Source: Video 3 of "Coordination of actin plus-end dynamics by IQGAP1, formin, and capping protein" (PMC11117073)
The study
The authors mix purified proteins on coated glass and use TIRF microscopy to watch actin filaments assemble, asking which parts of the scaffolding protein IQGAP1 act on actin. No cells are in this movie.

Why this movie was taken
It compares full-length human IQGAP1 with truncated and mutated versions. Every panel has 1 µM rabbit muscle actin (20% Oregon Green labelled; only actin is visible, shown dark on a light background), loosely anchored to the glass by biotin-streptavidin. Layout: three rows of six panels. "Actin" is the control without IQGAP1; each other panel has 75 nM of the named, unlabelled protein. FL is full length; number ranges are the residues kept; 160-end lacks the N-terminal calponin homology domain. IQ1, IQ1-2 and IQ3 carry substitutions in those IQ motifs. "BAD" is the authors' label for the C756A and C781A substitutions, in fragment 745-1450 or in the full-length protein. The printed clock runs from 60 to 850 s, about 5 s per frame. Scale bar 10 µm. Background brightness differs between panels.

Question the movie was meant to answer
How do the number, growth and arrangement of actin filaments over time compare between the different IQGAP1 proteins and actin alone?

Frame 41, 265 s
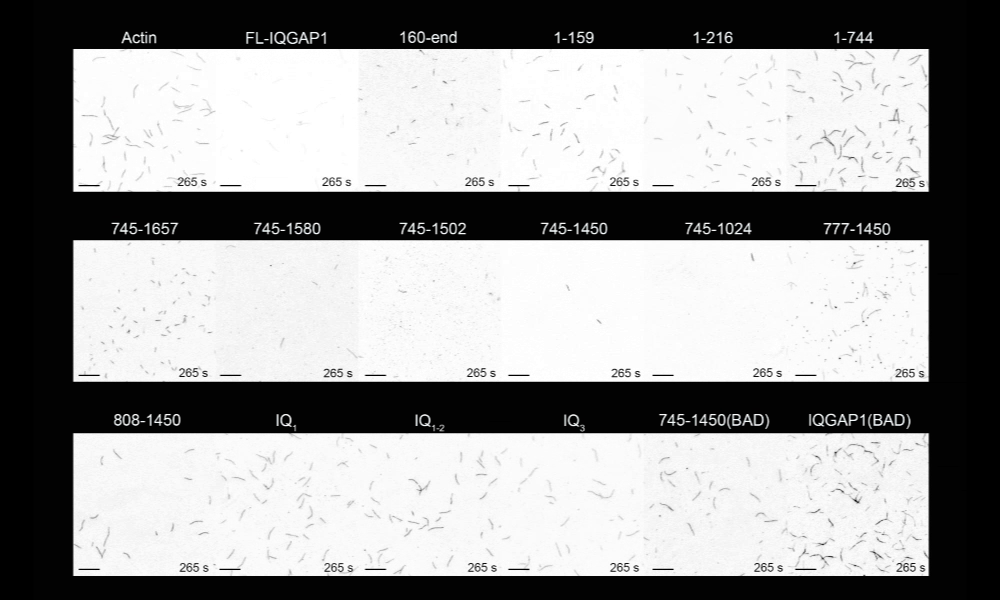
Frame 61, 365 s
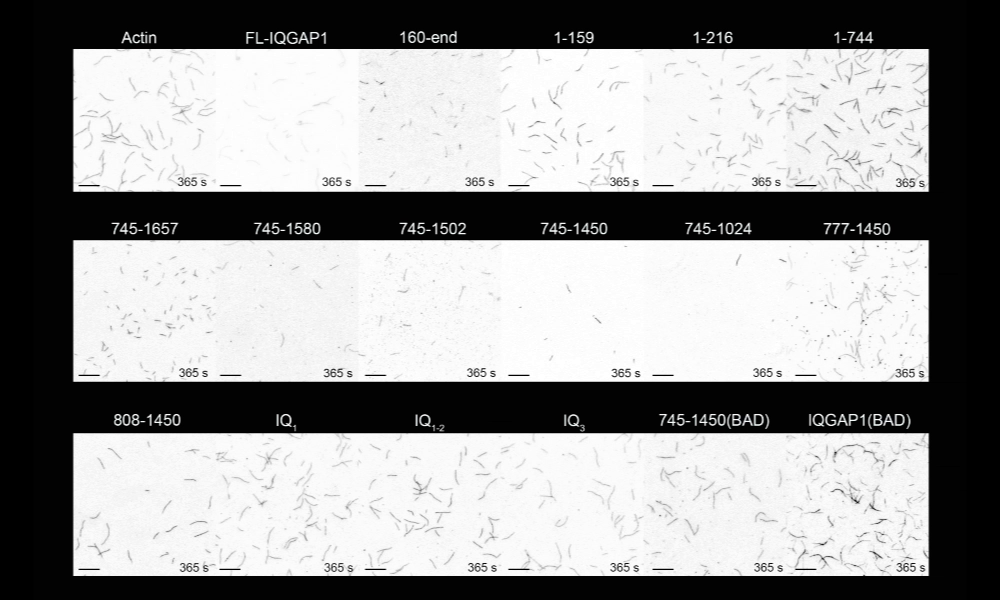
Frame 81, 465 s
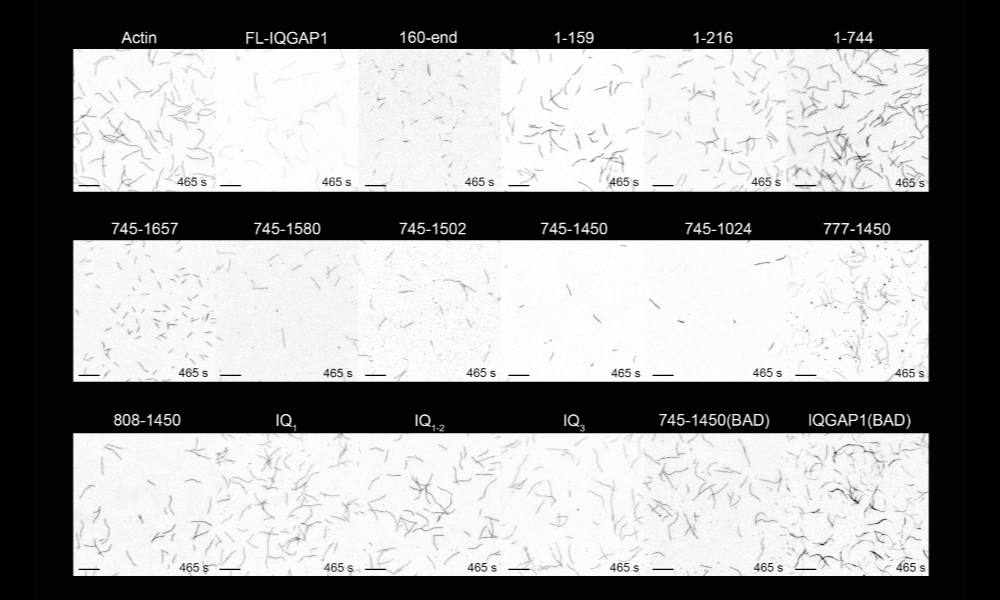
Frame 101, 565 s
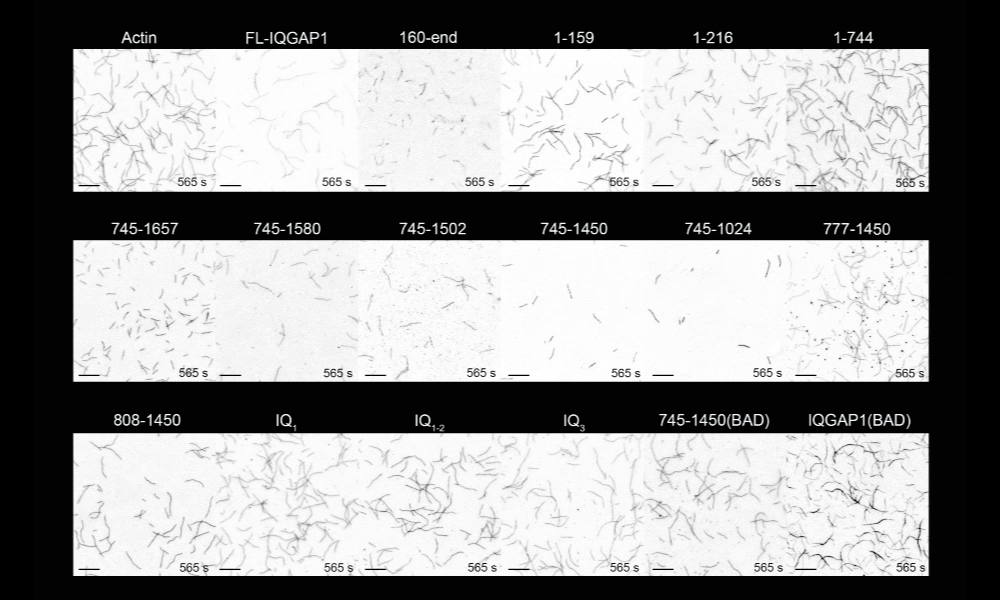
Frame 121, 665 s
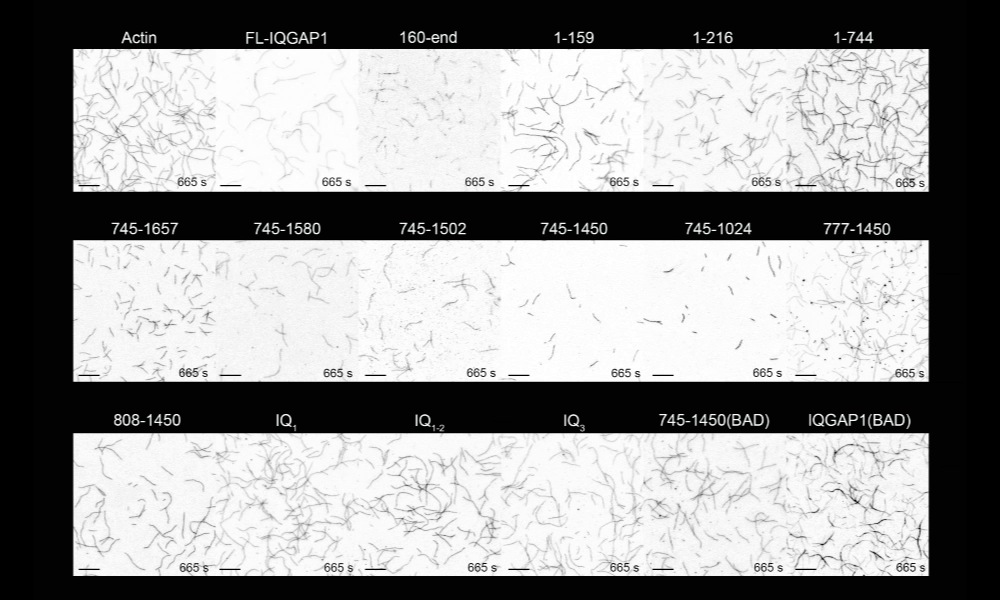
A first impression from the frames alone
FL leaves few, long, fixed filaments; removing residues 1-159 leaves many short, mobile rods. Seen: FL filaments are sparse, curve, reach control-like lengths and join into dark forked strands that stay put. 160-end shows many rods of a few micrometres that change place between frames. Filaments with 1-744, which has the calponin homology domain, also keep shifting. Inference: neither the N-terminal half nor 160-end reproduces the fixed state, so stable holding may need side binding and C-terminal contacts together. The calponin homology domain may also change how the C-terminal half meets barbed ends, for example by drawing the protein onto filament sides. Loosely held rods can look short because part of their length leaves the TIRF field.

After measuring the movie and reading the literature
Whole IQGAP1 holds actin filaments still
On coated glass, actin filaments made with whole IQGAP1 stay in place and join up, while in the one field made with IQGAP1 lacking its first 159 residues they look short and keep moving; other panels move as much, so loose anchoring cannot be separated from a protein effect.

What cannot be settled comes first. There is one 160-end field and one other 160-end filament, tether density was not varied, and only actin is visible here. Any cause is inference.

The contrast itself is there. With full-length (FL) IQGAP1, filaments stay in place, lengthen and meet in forks; with 160-end, rods of about 2 um change place every 5 s. Over 15 s, 94% of FL length is still in place, against 43% for 160-end and 75% for actin alone. Threshold, matched noise, drift and repeated frames do not account for this.

The FL half repeats: 5 of 5 doses in the concentration movie are fixed (0.93-0.96) against 0.69 for its control. In Video 4 one 160-end filament swings, while one FL and one BAD filament keep their angle.

The domain argument does not hold well. FL-BAD, without plus-end pausing, holds as firmly as FL (0.96, one field). Among pieces without the calponin homology domain, 745-1450 is fixed at 0.95 and 745-1024 mobile at 0.44; 1-744, which has the domain, is 0.43. With deliberately loose anchoring, chamber differences probably supply much of this spread. For FL, crosslinking by a side-binding dimer is the ordinary account and fits the bundling in Fig. 3I.

The short rods are less certain. The paper reports that 160-end filaments appeared shorter yet grew faster than FL, 6.96 against 5.79 subunits/s/uM. At that rate a filament gains about 9 um from 310 to 810 s (2.7 nm per subunit, established), yet the median goes from 2.0 to 1.7 um while objects rise from 21 to 53. The slow-growing 745-1657 lengthens from 1.7 to 4.3 um. So growth rate is not the answer. Matched noise alone lowers FL's late median to 4.0 um. Rods partly outside the TIRF field are suggested by dotted curves and a dimming end, but linking at low threshold gave only 2.3 um, so truly short filaments remain possible.

Fig. 1F shows no significant change in filament number with FL, so 'few' holds for this panel only. The source reports length and bundling, not mobility. What is new is small: mobility numbers, and a warning that 160-end rates rest on 51 measurable filaments. Replicate fields on firmly anchored seeds would decide.

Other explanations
(a) Chamber, tether or focus differences explain everything, including FL. For: 1-744, 1-216, 745-1024 and 160-end all 0.43-0.47, and 745-1450, 808-1450 without the calponin domain 0.89-0.95; one field each. Against: FL fixed in 6 of 6 fields, FL-BAD in 1 of 1. 0.2.
(b) First reader: N-terminal side binding plus C-terminal contacts are needed together. For: neither 1-744 nor 160-end holds. Against: 745-1450 and 808-1450 hold without the N-terminus, FL-BAD holds without plus-end pausing. A dimer with two calponin domains predicts the same for FL. Not separable from crosslinking here. 0.15.
(c) 160-end makes more, truly short filaments by nucleation, severing or release. For: objects 21 to 53 with median near 2 um, visible polymer levels near 120 um, low-threshold linking does not lengthen them. Against: severing not seen, rods cannot be followed, V4's 160-end filament keeps growing. 0.3.
(d) Noise and segmentation. Matched noise halves FL's late median from 7.7 to 4.0 um (different thresholds) but leaves it above 1.7 and leaves motion unchanged. A contributor; 0.1 as the full account of length, near 0 for motion.
(e) Calponin domain alters barbed-end meeting. Paper: end occupancy lower with SNAP-160-end than FL (Fig. 3G); this movie cannot test it.

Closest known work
Nearest, opened: PMC11117073 (source). Same: shorter and less bundled 160-end filaments, FL bundling. Left as new: only the mobility numbers, from one field per protein, and the mismatch of visible rod length with the reported rate. PMC8315802 (opened): N-terminal pieces including human IQGAP1(1-678) bend actin on membranes; no 160-end or mobility assay. PMC3296274 (opened, review): calponin domain bundles, coiled coil dimerises, C-terminal half caps barbed ends. Abstract openings only: PMC9610768 (Rng2 domain slows actin on myosin), PMC2443286 (methylcellulose and actin). Hoeprich 2022 and Pelikan-Conchaudron 2011 were not found by my searches, so not read.

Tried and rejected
Wrong panel borders discarded and redone. Rejected: repeated frames, drift or noise as the cause of 160-end motion; slow growth as the cause of short rods, using the paper's rates; plus-end pausing as needed for holding (FL-BAD, 1 field); absence of the calponin domain as enough for mobility (745-1450, 808-1450). Failed to support my own reading: low-threshold linking of rods. V4's 160-end filament end varies more in brightness (CV 0.13 against 0.04-0.05), but it touches the crop edge in 14 of 21 frames and its other end does not vary more (0.10 against 0.11 and 0.15), so this is weak.

